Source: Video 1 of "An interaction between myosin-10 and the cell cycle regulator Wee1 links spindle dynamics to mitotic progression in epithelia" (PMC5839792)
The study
The authors use the epithelium of intact Xenopus laevis embryos to ask whether and how cells link the position and movement of the mitotic spindle to the timing of anaphase. They study the motor protein myosin-10, the kinase Wee1, and Wee1's target Cdk1 with its partner cyclin B.

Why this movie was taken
It is part of the description of where Cdk1 and cyclin B are found in epithelial cells, to go with images of fixed, stained embryos. Live stage 10 (early gastrula) embryos express cyclin B-GFP (green) and mCherry-histone H2B (red, DNA/chromosomes) after microinjection at the two- or four-cell stage; overlap of the two looks yellow to orange. No drug or other perturbation is described for this movie. Live imaging was by point-scanning confocal microscopy with a 60x objective. Single panel, 74 frames; the frame interval is not stated, and the first and last frames show no clock or scale bar.

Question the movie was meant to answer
Where is cyclin B in epithelial cells as they go through division, and does its distribution or level change over time?

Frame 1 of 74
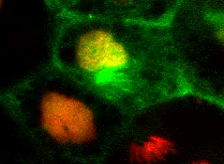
The cells here are surface epithelial cells of an early Xenopus gastrula, which divide while keeping contact with their neighbours. Cyclin B binds and activates Cdk1, driving entry into mitosis; Wee1 restrains Cdk1 by phosphorylation, and the anaphase-promoting complex later marks cyclin B for destruction, allowing mitotic exit. Cyclin B-GFP reports where the cyclin is and how much remains, while mCherry-H2B shows chromosome state. The movie asks whether cyclin B occupies particular sites and how these change through division.

The cells are out of step. The central cell has a rounded, two-lobed nucleus with diffuse chromatin, so it is in interphase or at most very early prophase. Its cyclin B is already in the nucleus, and is most concentrated in a patch against it from which fine streaks fan into the cytoplasm. This is probably a centrosome with its microtubules, though neither is labelled. Cyclin B also lines the cell borders, suggesting a cortical pool. The neighbouring nucleus holds less cyclin B relative to histone. A third cell has condensed, ragged chromosomes and almost no cyclin B signal: it may have degraded its cyclin, or simply inherited little of the injected reporter, so one frame cannot decide.

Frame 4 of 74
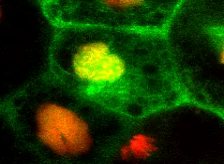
The central cell is probably entering prophase. Cyclin B in its nucleus rises by about 15% relative to histone, while the chromatin turns from nearly even to coarse, with cyclin-rich gaps between clumps. The nuclear outline persists, so the envelope has probably not broken down. Over the same interval the juxtanuclear patch shrinks and fades. In other vertebrate cells, cyclin B–Cdk1 gathers at centrosomes and then enters the nucleus rapidly in prophase. Transfer from the patch would fit that, but import from the wider cytoplasm, or the centrosome leaving the focal plane, could also explain it. Cyclin B remains along the cell borders.

The neighbouring nucleus keeps its smooth chromatin and low cyclin, but it too becomes slightly cyclin-richer relative to histone, so only part of the central rise is specific; the brightest nuclear signal is also saturated, which could hide a larger one. In the low-cyclin cell, the chromosome mass compacts and shifts, relative to its neighbours, away from a second histone-positive mass seen at first. This suggests anaphase and favours cyclin destruction, though low reporter inheritance remains possible.

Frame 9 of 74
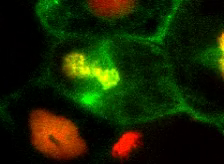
The central cell is passing from prophase into probable prometaphase, with cyclin B now marking two opposed poles. The chromatin reaches its most cyclin-rich state, then the rounded nucleus pinches into a dumbbell of condensed chromosomes. Cyclin B concentrates below the waist, and a fainter fan appears on the opposite side, probably two centrosomes with an assembling spindle between them. Microtubules pushing into the nucleus would explain the pinch. The envelope is probably breaking down, but cyclin still fills gaps between the chromosomes, so complete rupture is not shown.

The lower patch's return weakens the earlier idea that its cyclin moved into the nucleus; a changing focal plane explains its fading better. The dimmer cell borders may have the same cause, since neighbouring borders dim too, so they do not establish cortical loss or degradation.

The cell to the right also has cyclin-rich chromosomes and an adjoining fan, supporting spindle association. The low-cyclin cell's chromosomes stay compact and cyclin-poor, consistent with mitotic exit.

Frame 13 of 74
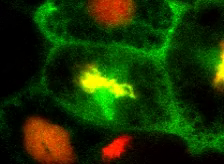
The central cell is well into prometaphase, gathering its chromosomes between two half-spindles. The rounded chromosome lobe on one side collapses step by step into a dense, ragged band, while a loop of chromosomes at the other end has yet to join. Cyclin B changes from a compact polar patch into a cone reaching from the pole to the chromosomes, as expected if it decorates growing spindle microtubules. With no nuclear outline left and the cone abutting the chromosomes, envelope breakdown is now well supported. The opposite half-spindle looks more diffuse, perhaps because it tilts out of focus.

Pole and chromosomes also shift together toward the cell's middle, more than the neighbouring nuclei move, so the spindle is probably being centred, plausibly by astral microtubules pulling at the cortex.

Cyclin B remains strong on the chromosomes, with no sign of the destruction that precedes exit. Borders brighten in non-mitotic neighbours too, supporting a focal change. The low-cyclin cell's chromosomes stay compact, so that cell has not visibly completed exit.

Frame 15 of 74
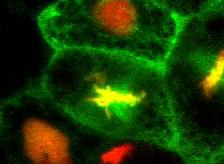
The central cell is in late prometaphase, drawing its chromosomes toward a metaphase plate. The thick lobe and the trailing loop flatten into a narrow bar, which swings to lie more squarely across the spindle. Congression is incomplete: one faint cluster lies off the plate on the upper half-spindle's side, and an arm projects toward the lower pole. Kinetochore attachment and chromokinesin forces probably bring such stragglers in, although the cluster may have just entered focus.

These outliers carry less cyclin B relative to histone than the central plate, and the right-hand cell's plate, flanked by cyclin on both sides, also has cyclin-poor ends. Some of the overlap may therefore come from spindle or kinetochore-associated cyclin rather than even coating of chromatin. The lower cone shortens and broadens, probably as the spindle tilts or reorients. The plate moves further downward, but surrounding cells shift too, so only part of this is spindle movement. Cyclin remains high on the plate, with no sign of anaphase.

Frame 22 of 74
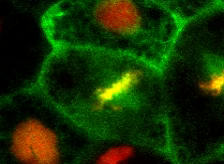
The central cell has nearly completed congression and is now turning its spindle. The chromosomes first tighten into a compact bar as the straggler on the upper side fades, either joining the plate or leaving focus. The plate then swings through roughly 35–40°, mostly late in the interval, and its cyclin-rich cone turns with it, so the whole spindle is rotating. The right-hand cell's plate turns the opposite way, so tissue drift cannot explain both. The central spindle ends closer to its cell's apparent long axis, probably moved by cortical forces on astral microtubules, which are not visible here.

Cyclin B persists on the plate and half-spindle. Both look dimmer at the end, but histone also dims, so tilt or focus could explain this and destruction is not shown. Cyclin-poor chromosomes still lie beside one plate end, so alignment may be incomplete. The low-cyclin cell's chromosomes become smoother and rounder, favouring mitotic exit.

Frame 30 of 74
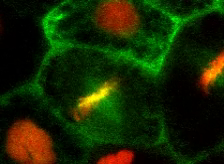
The central cell is holding in metaphase while its spindle travels sideways through the cytoplasm. The plate keeps nearly the same tilt but slides mostly along its own length, bringing one end near the cortex. Most of the shift comes early and then slows, and it far exceeds the drift of neighbouring nuclei. The rotation has therefore largely paused while translation continued, probably through unequal astral pulling at the cortex.

Cyclin B persists on the plate's middle and on the half-spindle cone, with a fainter fan opposite, so mass destruction has not begun. The stray chromosomes beside the plate merge with its end, yet both ends become cyclin-poor, more clearly on the cortex-facing side. This strengthens the case for kinetochore or spindle-bound cyclin over uniform chromatin coating.

The right-hand cell's plate turns steeply late on, but it loses cyclin relative to histone throughout the interval, by more than a quarter compared with the neighbouring interphase nucleus. Cyclin destruction has therefore probably begun there, although the changing view of the plate contributes uncertainty. The low-cyclin cell's chromatin is now a smooth-edged, lobed mass, as expected of a nucleus re-forming after division, so this supports mitotic exit. It remains cyclin-poor, with at most a slight recovery.

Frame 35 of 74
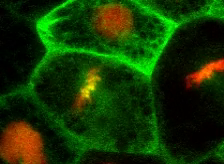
The central cell is still in metaphase, and its spindle has begun rotating again. The plate steepens, swings back, then turns steadily through the second half of the interval, for a net change of roughly 25°. This exceeds any turn of the surrounding cells and brings the inferred spindle axis closer to the cell's apparent long axis. Such rocking probably reflects a shifting balance of pulling forces on astral microtubules. The right-hand cell's plate also turns back from its steep tilt, so reversals are not unique to one spindle.

Cyclin B stays on the plate's middle but breaks into patches, perhaps at kinetochores, while the half-spindle cone becomes faint. Cytoplasm and borders brighten, most strongly in the interphase neighbours, so focus or detection has changed. Against that rise the plate's cyclin does not keep pace: it falls by about a sixth relative to the neighbouring interphase nucleus. Early destruction is therefore plausible, with local release as an alternative. The right-hand plate loses more, about 40% on the same comparison, strengthening the case for destruction there, but neither plate has split into anaphase.

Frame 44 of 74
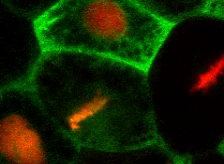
The central cell is probably destroying cyclin B while still in metaphase, and its spindle is rotating again. Its plate loses over a third of its cyclin, judged against histone and the neighbouring interphase nucleus, with the loss spread through the interval, and its cytoplasm dims too. The interphase neighbour above keeps its strong cytoplasmic and cortical signal, so this is more than a field-wide fade, although local focus may contribute to the dimmer borders. In other vertebrate cells, the anaphase-promoting complex starts degrading cyclin B once the spindle checkpoint is satisfied, before sister chromatids separate (PMC11445581). The right-hand cell fits this sequence better: its cytoplasm and plate become nearly cyclin-free, yet the plate has not split.

The central plate also moves toward the lower cortex and turns back about 30°, most of it within a few frames late on, undoing the earlier gain in long-axis alignment. Cortical pulling probably remains unbalanced. A looped, then splayed, cluster of cyclin-poor chromosomes at its lower end largely folds into the bar, suggesting late congression.

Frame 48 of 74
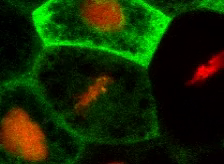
The central cell is still in metaphase, and its spindle is moving back from the lower cortex toward the middle of the cell. The plate moves inward by more than the borders and neighbouring nuclei shift, and it steepens by roughly 10°, partly reversing the last turn. The forces positioning the spindle therefore remain dynamic, probably through a changing balance of astral pulling.

The plate loosens into a ragged, dimmer band, but no two separating sets appear and histone fades along with cyclin B, so tilt or defocus explains this better than anaphase. Small cyclin-rich spots stand out near its upper end, possibly kinetochores, although these are unlabelled. Cyclin haze persists beside the plate and the cytoplasm looks almost unchanged, yet every interphase neighbour brightens over the same frames. Relative to them, both the plate and the cytoplasm lose roughly another quarter of their cyclin, so destruction is probably continuing under a field-wide brightening.

The right-hand cell's nearly cyclin-free plate rocks but stays unsplit. If its reporter was degraded, anaphase has not followed immediately; endogenous, unlabelled cyclin could also remain.

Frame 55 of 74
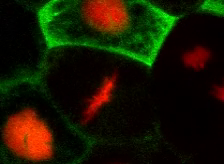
The central cell clears cyclin B while still in metaphase. Relative to its interphase neighbours, the earlier slow fall continues through the first half of the interval, then speeds up until plate, cytoplasm and outer borders have lost most of the reporter. The plate stays sharp and unsplit, so gross defocus is unlikely; its brighter histone is no added proof, because the interphase nuclei brighten too. Those neighbours also become somewhat cyclin-poorer, so focus, detection or bleaching may contribute, but they keep far more signal. The anaphase-promoting complex is probably responsible. Clearance from plate and cytoplasm together argues against simple release from the spindle.

The right-hand cell enters anaphase: its plate shortens, splits and resolves quickly into two chromosome masses lying apart across the former plate. It was nearly cyclin-free well beforehand, about eight frames before the split, supporting reporter loss before chromatid separation, with a delay.

The central plate briefly flattens, then steepens by roughly 10–15° overall as cyclin falls. Its displacement is close to its neighbours' drift, so spindle rotation continues without clear translation.

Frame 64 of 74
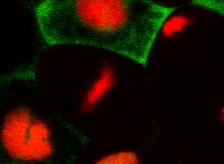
The central cell stays in metaphase although its cyclin B reporter is now nearly undetectable, as its spindle keeps rocking. The plate makes two swings of roughly 15°, flattening slowly and recovering, then flattening and recovering again within about two frames, so net rotation is close to zero. Its lower end approaches the nearby cortex and withdraws. Probably unequal astral pulling still acts after most cyclin is lost. The plate ends shorter and thicker but unsplit, so anaphase onset is not established. This resembles the delay in the right-hand cell.

That right-hand cell is well into anaphase. Its two chromosome sets more than double their separation, and the visible upper set compacts and travels to the cortex beside the cyclin-rich neighbour, quickly at first, then more slowly. Spindle elongation and poleward movement could both contribute.

Below the central cell, a smooth nucleus comes into view where the low-cyclin cell's re-formed nucleus had slipped out of the field, so it is probably the same one. It now holds more cyclin relative to histone than the lower-left nucleus, with little in its cytoplasm, suggesting that cyclin is made again in the next interphase. The other interphase neighbours lose cyclin signal, so bleaching, focus or detection probably contributes to their fading, but the upper cell retains strong borders. Neither dividing cell visibly regains cyclin B.

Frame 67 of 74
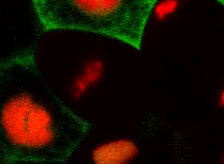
The central cell remains without detectable cyclin B, and its chromosomes may be approaching anaphase, but separation is not yet shown. The compact plate first gains a toothed edge, then broadens and breaks into dimmer, granular patches without forming two sets. Early loosening of sister chromatids could produce this, but so could a plate tilting or leaving focus. The lower-left interphase nucleus stays bright, so any focal change is mostly local to the spindle, although the whole tissue also shifts abruptly at the end. The plate flattens by about 10° and then partly recovers, while shifting modestly toward the lower-left neighbour's border relative to surrounding cells, so spindle positioning probably continues after most cyclin is gone.

The interphase neighbours' cyclin signal brightens together for a frame or two and then falls back, as a change of focus or detection would do, so it is not a lasting recovery. The central cell stays dark even at that brighter moment, which strengthens the case for degradation. The nucleus below keeps more cyclin relative to histone than the lower-left nucleus. The right-hand cell's visible chromosome set stays condensed and cyclin-poor and moves mostly with the tissue, so its rapid travel has ended.

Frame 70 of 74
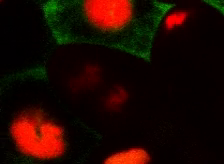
The central cell enters anaphase, well after its cyclin B reporter became nearly undetectable. Its plate first broadens into a diffuse mass, then resolves within two frames into two chromosome sets that move apart roughly perpendicular to the former plate. This makes the earlier loosening more likely a prelude to separation, though focus remains a possible contributor. Separase has probably cut the cohesin holding sister chromatids together, letting spindle forces pull them apart. Both sets look dim, probably because they lie partly out of focus. Separation runs close to the cell's apparent long axis, so the rocking spindle divides near that alignment.

As in the right-hand cell, reporter loss precedes separation by a delay, so falling cyclin does not immediately trigger the split; some unlabelled cyclin may have persisted.

Interphase neighbours lose border signal, and their nuclei become poorer in cyclin relative to histone, so focus or bleaching still affects comparisons. The right-hand cell's visible chromosome set remains condensed near the cortex and drifts with the tissue.

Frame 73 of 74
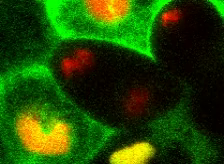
The central cell is carrying out anaphase, and its cyclin B looks truly destroyed. The two chromosome sets move apart steadily, doubling their separation in three frames with no slowdown yet, along an axis close to the cell's long axis. Spindle elongation and shortening kinetochore fibres could both drive this. The set nearer the upper neighbour sharpens into a two-lobed mass while its partner stays dimmer, probably because the spindle tilts through focus. The visible outline shows no cleavage furrow.

Cyclin B signal jumps about sixfold in one frame in every interphase neighbour while histone does not, too abruptly for synthesis, so detection or display of the reporter has probably changed. That makes the neighbours' earlier fading unreliable as cyclin loss, and means weak signal was hidden before. Even at this sensitivity both dividing cells stay nearly dark: only a faint trace appears on their chromosomes, roughly a tenth of the metaphase level when scaled to the lower-left nucleus. This strengthens the case for degradation in both, without proving it complete.

The neighbours retain cortical cyclin B, while the lower-left nucleus holds it around a cyclin-rich notch, perhaps a centrosome. The lower nucleus is cyclin-rich relative to its cytoplasm. It is probably the one that re-formed in the low-cyclin cell, so its cyclin more likely marks a new interphase than imminent mitosis, and its chromatin remains smooth.

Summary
Cyclin B–Cdk1 drives epithelial cells into mitosis, and cyclin destruction lets them leave. The frame interval is unknown, so times are frame numbers. The central cell starts with nuclear cyclin B and a cyclin-rich patch beside the nucleus, probably a centrosome. Its chromatin condenses by about frame 9 and gathers between two half-spindles by frame 13, with cyclin B on chromosomes and spindle. A plate forms by about frames 15–22. The spindle then rotates, travels and rocks, probably through unequal pulling on astral microtubules, while cyclin B persists on the plate's middle.

Measured against histone and an interphase neighbour, the plate's cyclin starts falling around frames 31–35, halves by frame 44 and is below about a tenth by frame 56, on an unsplit plate. The spindle keeps rocking until the sister chromatids separate around frames 69–70, near the cell's apparent long axis, and they are still moving apart at frame 73. The right-hand cell follows the same order earlier, losing cyclin from about frame 22 to frame 44 and splitting its plate by frame 53. The low-cyclin cell begins in probable anaphase, has a smooth re-formed nucleus by about frames 20–26, and probably carries a cyclin-rich interphase nucleus by frames 60–73.

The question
Cyclin B changes both place and amount. It occupies the nucleus, the juxtanuclear patch, cytoplasm and cell borders before envelope breakdown (frame 1), then the chromosomes and half-spindles (frames 13–15), and lastly the plate's middle (frame 35). It becomes nearly undetectable before anaphase (frames 55–64), and probably returns to the nucleus in the next interphase. At frames 72–73 interphase neighbours brighten abruptly, probably through a detection or display change, yet both dividing cells show only a trace, which supports real degradation.

The movie answers the question clearly for the broad sequence, but only partly for exact sites and timing. Centrosomes, kinetochores and microtubules are unlabelled, focus and brightness vary, weak signal is lost in the dark frames, the reporter is injected, and only two cells are followed from plate to separation. The nucleus that regains cyclin leaves the field for about 25 frames, so its identity rests on position.

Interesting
1. Both cells hold an unsplit plate after reporter falls below about a tenth: roughly eight frames in the right-hand cell and thirteen in the central one. Residual endogenous cyclin, or slow securin loss or separase activation, could explain this. The order is fairly certain, the cause is not. Imaging a Cdk1 activity sensor and securin together, with a stable-cyclin control, would test it.

2. Cyclin B favours the plate's middle, while its ends and stray chromosomes are cyclin-poor (frames 15 and 35). In human cells cyclin B1 instead gathers on unattached kinetochores and leaves on attachment (PMC6446853), and it also binds chromatin (PMC11445581), so a spindle-bound pool at the plate's middle may explain this better than attachment state. Confidence is moderate, because tilt could contribute. Co-imaging kinetochore and microtubule markers in z-stacks, with and without nocodazole, would test it.

3. Nuclei indent beside cyclin-rich patches: the central nucleus pinches there by frame 9, and the lower-left nucleus has a cyclin-filled notch at frame 73. Centrosomal microtubules may deform the envelope, perhaps before mitosis. The association is visible, but its cause is a guess. Labelling centrosomes and lamina, then depolymerising microtubules or inhibiting dynein, would test it.

